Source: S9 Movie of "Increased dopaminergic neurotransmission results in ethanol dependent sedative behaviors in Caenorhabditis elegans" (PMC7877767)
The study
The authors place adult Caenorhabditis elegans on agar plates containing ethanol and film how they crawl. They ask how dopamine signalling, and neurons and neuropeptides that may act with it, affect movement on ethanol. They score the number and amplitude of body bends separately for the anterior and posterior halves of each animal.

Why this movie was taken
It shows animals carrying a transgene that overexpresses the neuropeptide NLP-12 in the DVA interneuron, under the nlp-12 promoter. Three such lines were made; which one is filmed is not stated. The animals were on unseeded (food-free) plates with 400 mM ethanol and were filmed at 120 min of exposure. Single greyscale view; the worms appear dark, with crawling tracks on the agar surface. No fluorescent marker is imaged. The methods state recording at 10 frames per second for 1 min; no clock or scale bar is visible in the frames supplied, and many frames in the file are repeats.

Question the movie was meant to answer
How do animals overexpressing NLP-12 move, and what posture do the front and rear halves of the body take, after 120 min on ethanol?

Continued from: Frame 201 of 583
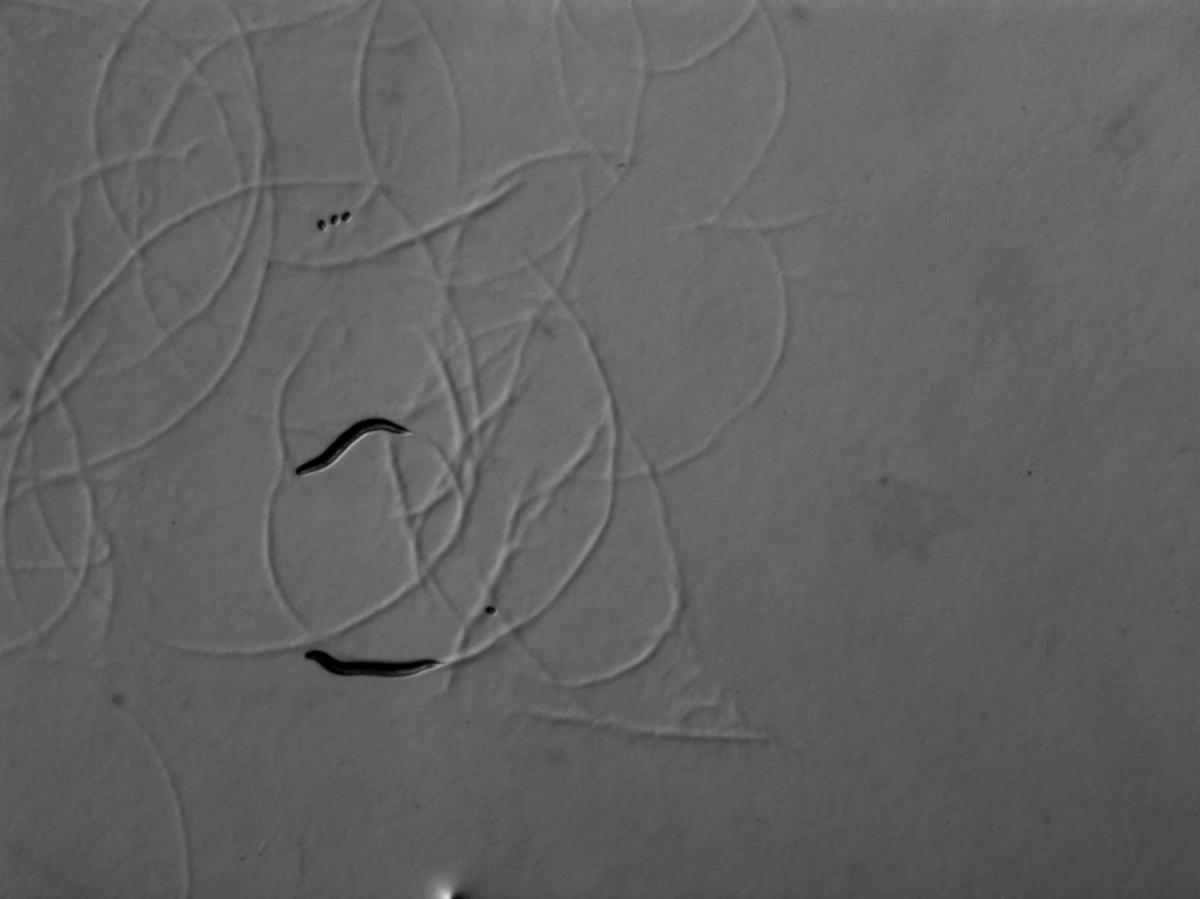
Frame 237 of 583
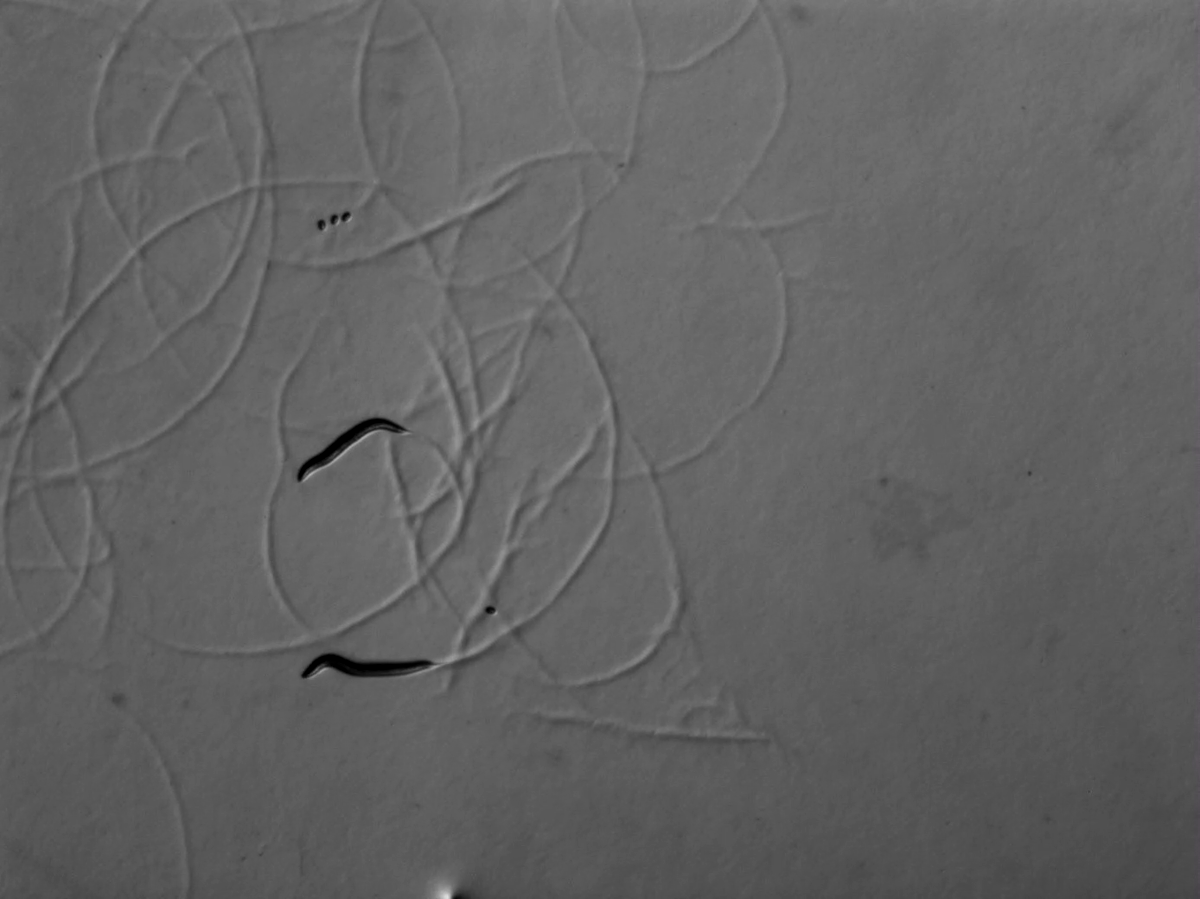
The upper worm's pause ends, so its stillness was a temporary drop in motor output rather than lasting paralysis. Its head tip first lifts slightly outward, then swings back to the same side as its rear arc, while that arc and the tail hardly move.

The lower worm completes the head reversal that began in my last note. The tip curls into a firm hook and holds it through several frames, then opens as the head reaches forward. This leaves a distinct bend just behind the head, and the opposite bend ahead of it in the wave has moved from the neck almost to mid-body, though only half as deep as the head bend at most. The rear half stays nearly straight and the tail draws in by about a twenty-fifth of a body length.

Head bends are therefore passed on but become shallow, and they give little travel. In the lower worm, the held hook probably reflects sustained contraction of one side's head muscles before the opposing side takes over. Excess NLP-12 could prolong it by raising cholinergic drive, but any other slowing of the switch would look the same.

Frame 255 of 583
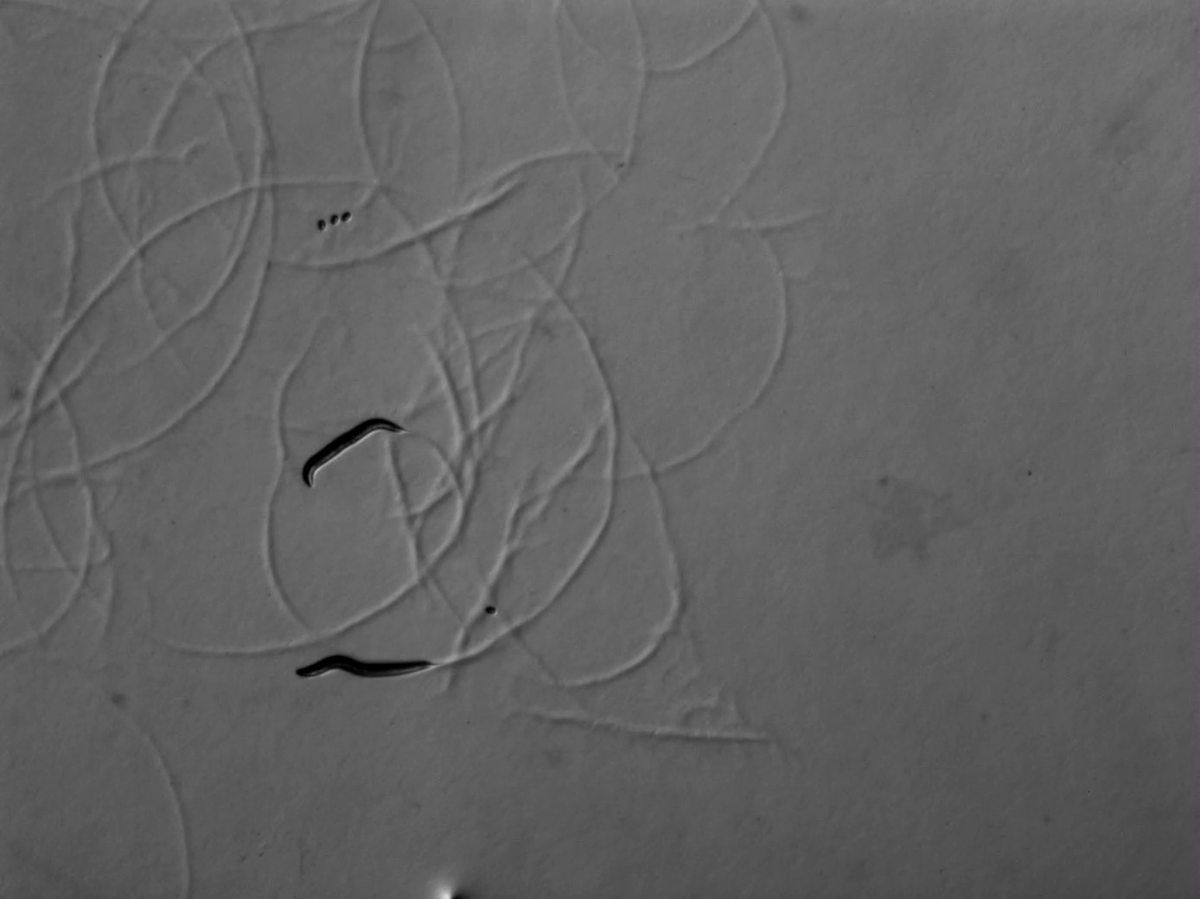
The upper worm builds a new head bend, confirming that its motor output has recovered from the pause. Its head tip curls steadily from a slight curve into a firm hook, on the same side as the rear arc, while that arc sharpens and the mid-body between them stays straight. The tail draws in by about a fortieth of a body length: small, but quick for this animal and more than the lower worm's tail manages in the same frames. Head bending here accompanies a little real forward movement.

The lower worm is in the opposite phase: its head lifts and reaches forward as the bend behind it becomes shallower and moves back to about a third of body length, with a faint counter-dip following. The tail stays almost in place. In efficient crawling, the body follows its bends along a nearly fixed track. Here the bend moves backward over the agar by about an eighth of a body length while the rear stays put, so the wave slips rather than producing thrust.

This favours weak conversion of anterior bending into whole-body movement, because the bends are too shallow to grip well. Any NLP-12 contribution to the hook remains unproven.

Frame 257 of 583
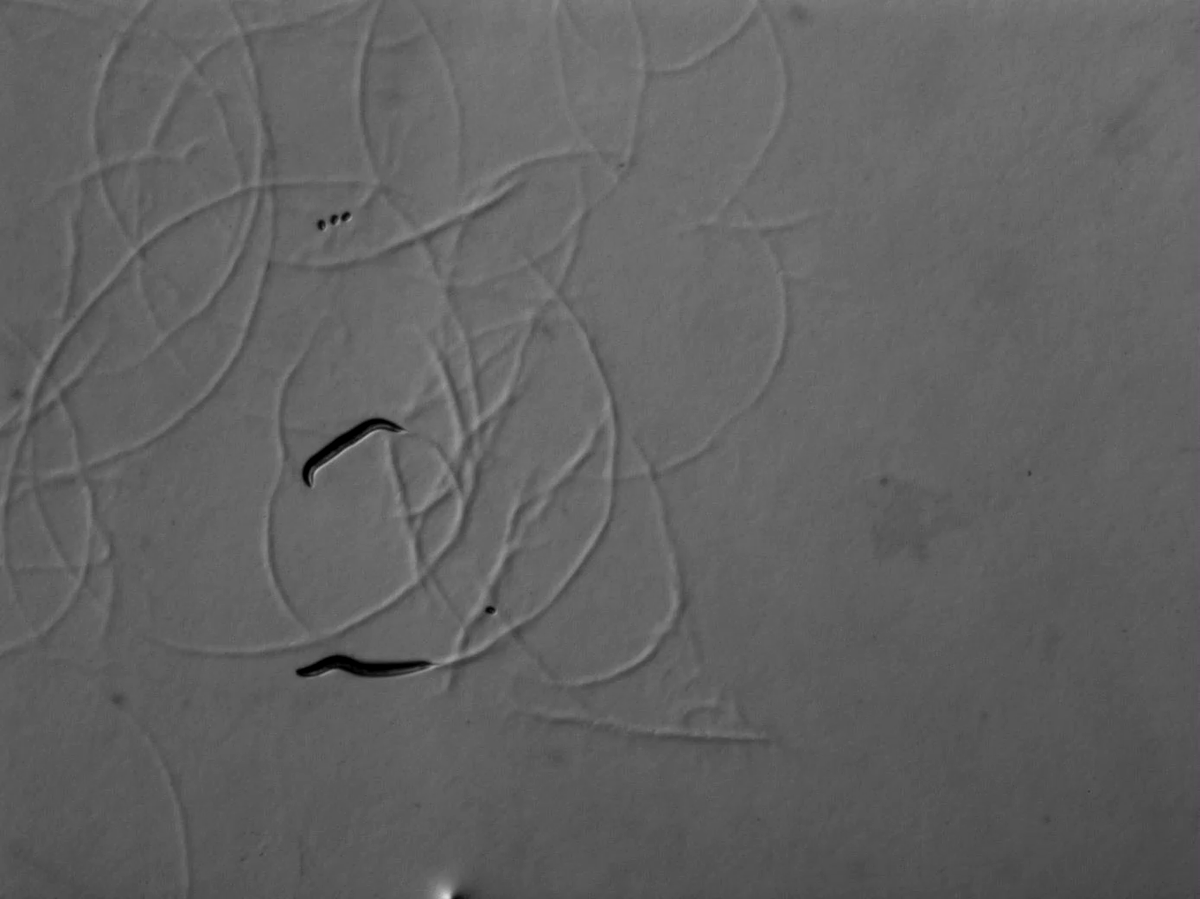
Neither worm visibly changes posture or position over these three frames. The upper animal keeps its firm head hook, straight mid-body and rear arc bent to the same side, while the lower keeps its forward-reaching head, the bend behind it and its nearly straight rear.

Both animals hold still together and the file contains many repeated frames, so this cannot be called a pause, unlike the one around frame 201, when the lower worm kept moving. It gives no new evidence on whether the lower worm's bend slips or fades, or on whether excess NLP-12 prolongs the upper worm's hook. The next useful test is whether that hook passes backward into the straight mid-body, as coupled segments should allow, or simply unwinds at the head.

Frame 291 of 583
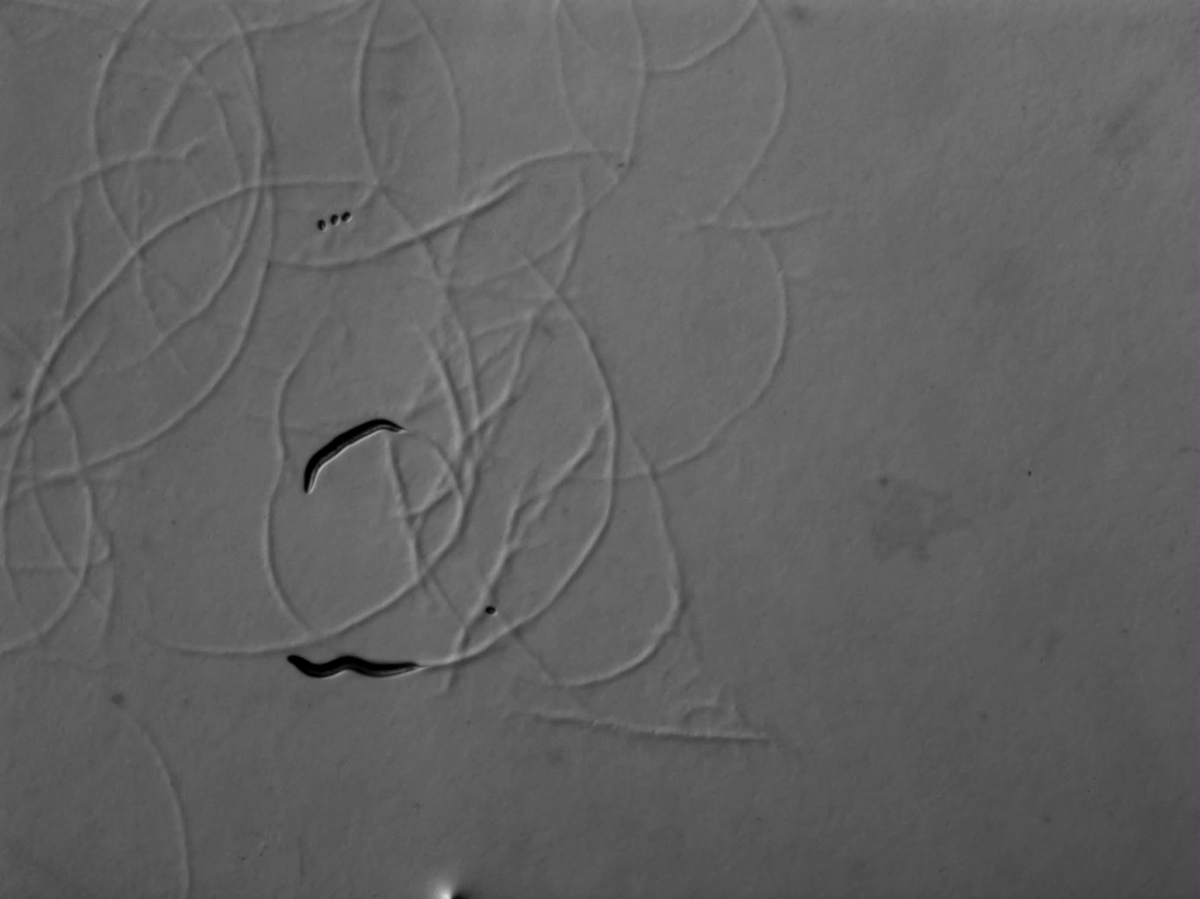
The lower worm produces its clearest coupled head-to-body wave so far. Its head quickly swings to the opposite side in the first half of the interval, then keeps reaching forward, while the bend behind it moves from the anterior third to near mid-body and stays distinct. The opposite bend in front of it in the wave shifts from mid-body into the rear third without losing depth. The body now holds an S-shape ahead of a still fairly flat tail. The tail draws in by about a tenth of a body length, the best gain yet, although the bends still slip back over the agar by a similar distance or a little less. Deeper mid-body bends thus go with more thrust in this animal.

In the upper worm, the hook opens into a broader bend slightly further back as the head extends, bringing curvature into the straight mid-body. This partly passes the test I set: the bend spreads backward, but the tail hardly moves. Proprioceptive relay probably survives in both worms; how ethanol or excess NLP-12 alters its depth remains unresolved.

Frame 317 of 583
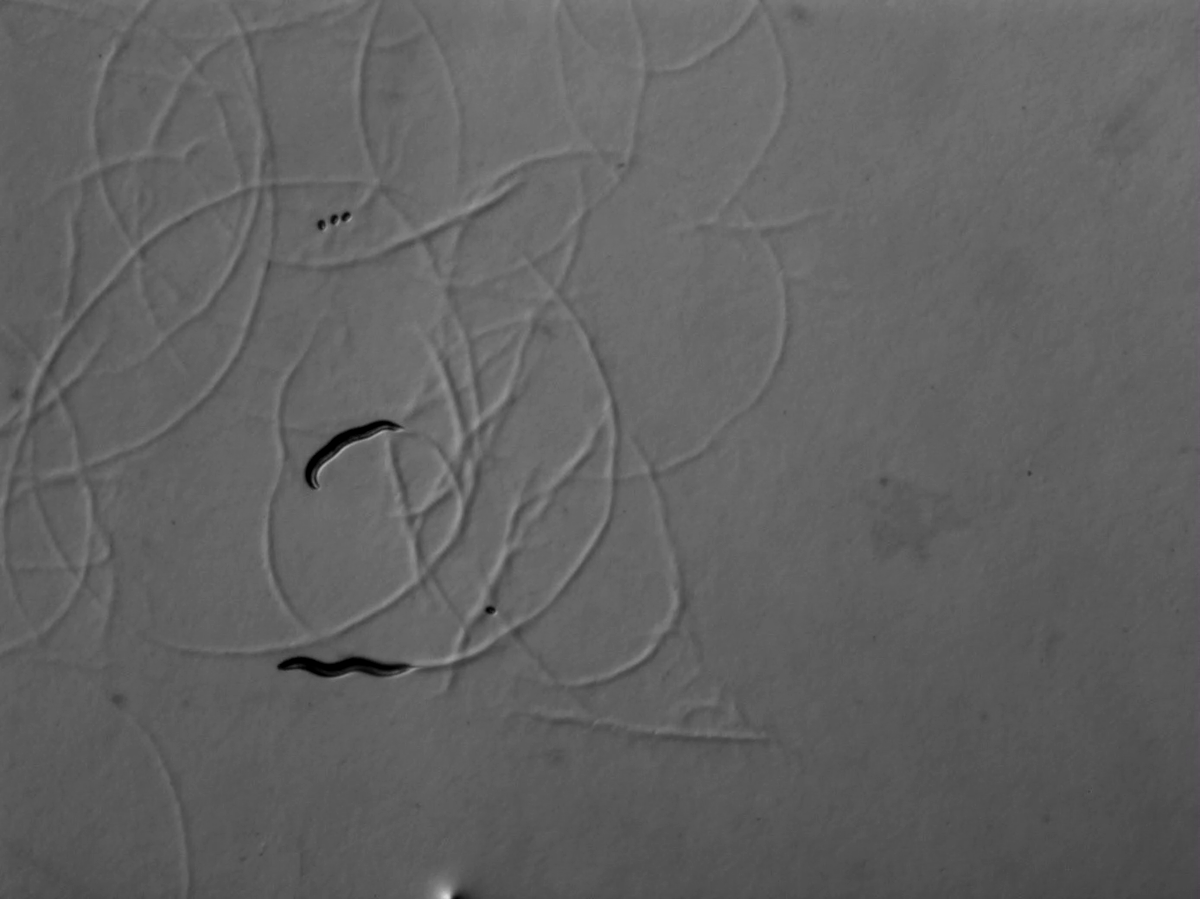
The lower worm's wave now reaches its posterior muscles with real depth and works as slow crawling. The head lowers and reaches forward early, then its tip slowly turns over to the other side, and the bends behind it shift toward the tail, giving the rear half a clear bend about as deep as those in front. Head and tail advance by roughly a twentieth to a twelfth of a body length while the mid-body crest drifts back over the agar by about as much as the tail gains. About half of the wave's motion is therefore thrust and half slip, better than at frame 255. The bends are evenly moderate along the whole body, so excess NLP-12 is not producing constantly deep front bends here.

The upper worm curls its head tip steadily into a new hook on the same side as its last one, with no visible opposite swing between and almost no tail movement. Its rear also changes: a faint counter-bend appears ahead of the rear arc, which moves closer to the tail and softens. The anterior hook is presently biased toward one side, which would turn it in circles like the curved tracks nearby, although it swung outward earlier. Uneven dorsal–ventral drive is a possible cause; ethanol and NLP-12 effects remain inseparable.

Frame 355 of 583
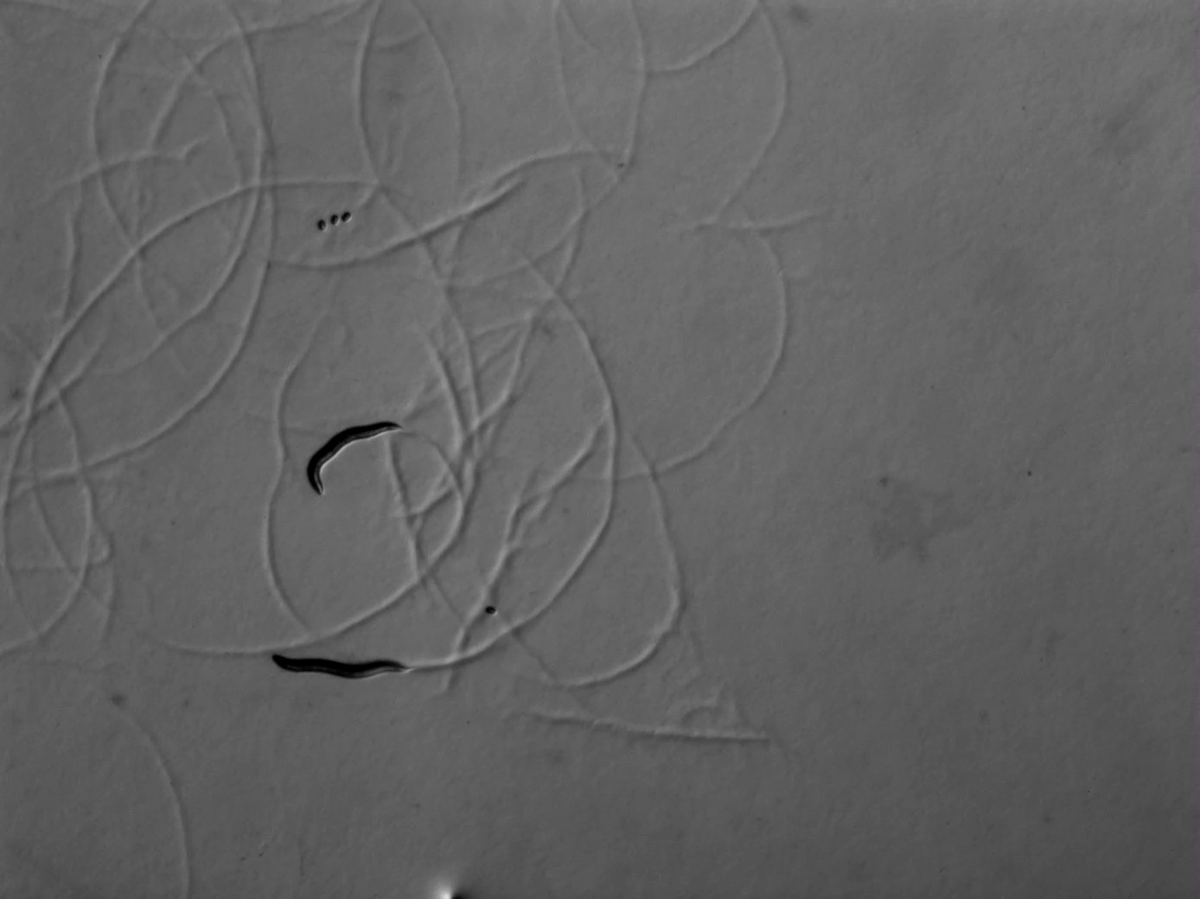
The lower worm carries its bends on into the tail while its front briefly flattens, so head-to-tail propagation is complete in this cycle. The mid-body crest moves to within a fifth of a body length of the tail tip with only slight loss of depth, and the trough behind the neck moves past mid-body at full depth. The newest bend, behind the head, is shallow, so the front half looks like one long, gentle curve. The head tip curls further into a small hook, then straightens quickly near mid-interval and lifts to the opposite side. The tail advances by only a few hundredths of a body length while the bends move back over the agar by several times as much. The posterior muscles are recruited, but most of the wave slips, perhaps because bends this shallow cannot push well against the agar.

In the upper worm, the hook opens slightly as the head reaches forward, leaving a broader bend just behind it, with almost no tail movement. This repeats its sequence before frame 291: a same-side hook unwinds into a curve of the front body, again without an opposite swing. The rear arc softens and shifts closer to the tail tip.

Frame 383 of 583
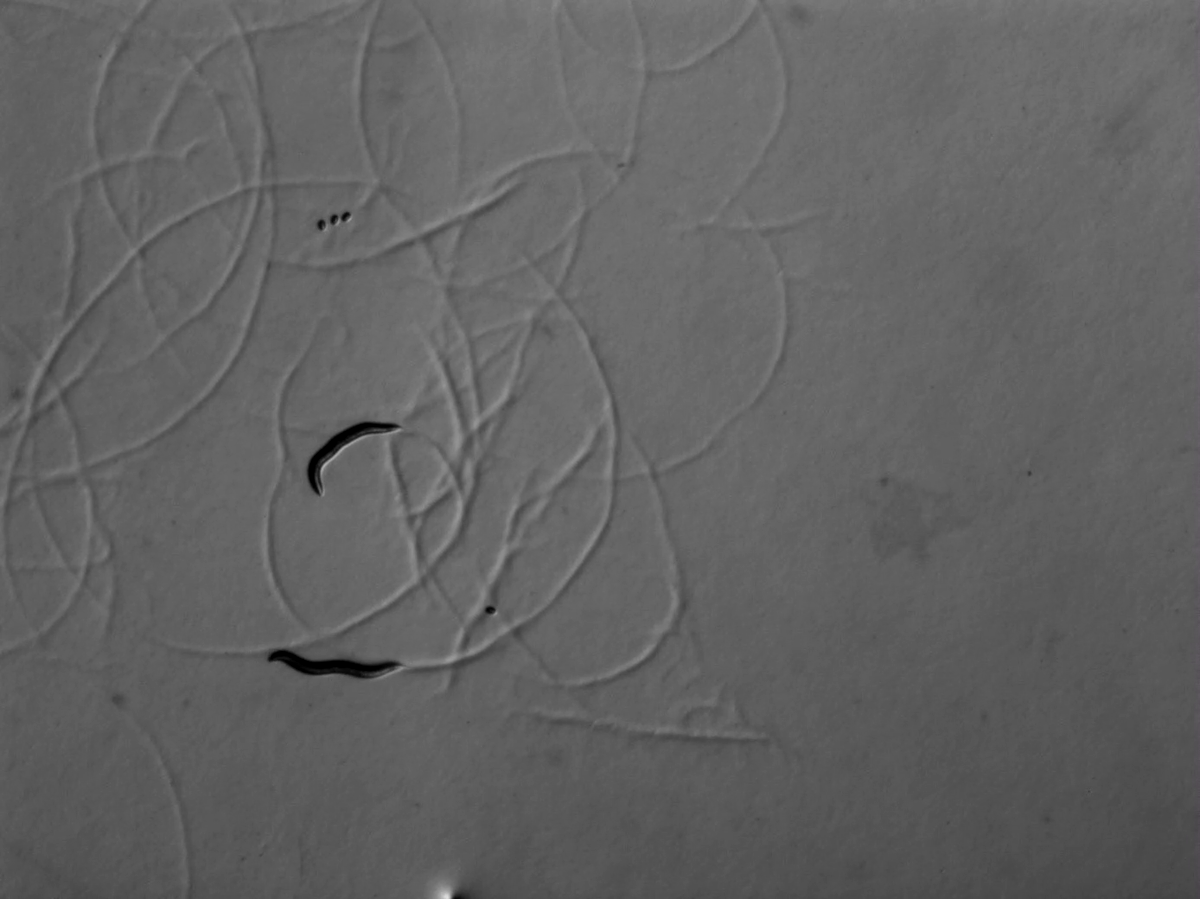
The lower worm starts another wave in front as the last one leaves behind. Its head completes the swing already under way, rising firmly early in the interval. It then reaches forward, and its tip turns over to the other side in the last frames, leaving a crest just behind the head. Further back, the crest that had reached the tail runs off it, and the posterior trough moves to about seven-tenths of the way along, almost unchanged in depth. A weak crest follows near mid-body. The body again shows alternating bends, strongest at the front, and the tail draws in by about a twenty-fifth of a body length, so a little of this bending becomes forward crawling.

The upper worm keeps its front bend almost unchanged while its neighbour moves, so its head circuit pauses for a second time. Its rear does not pause: the counter-bend ahead of the tail disappears, and the mid-body bend extends back into a fresh, smooth rear arc. Posterior muscles can thus go on relaxing and contracting while the head is held, so the two halves are not always active together. Excess NLP-12 evidently does not keep this animal's head bending continuously.

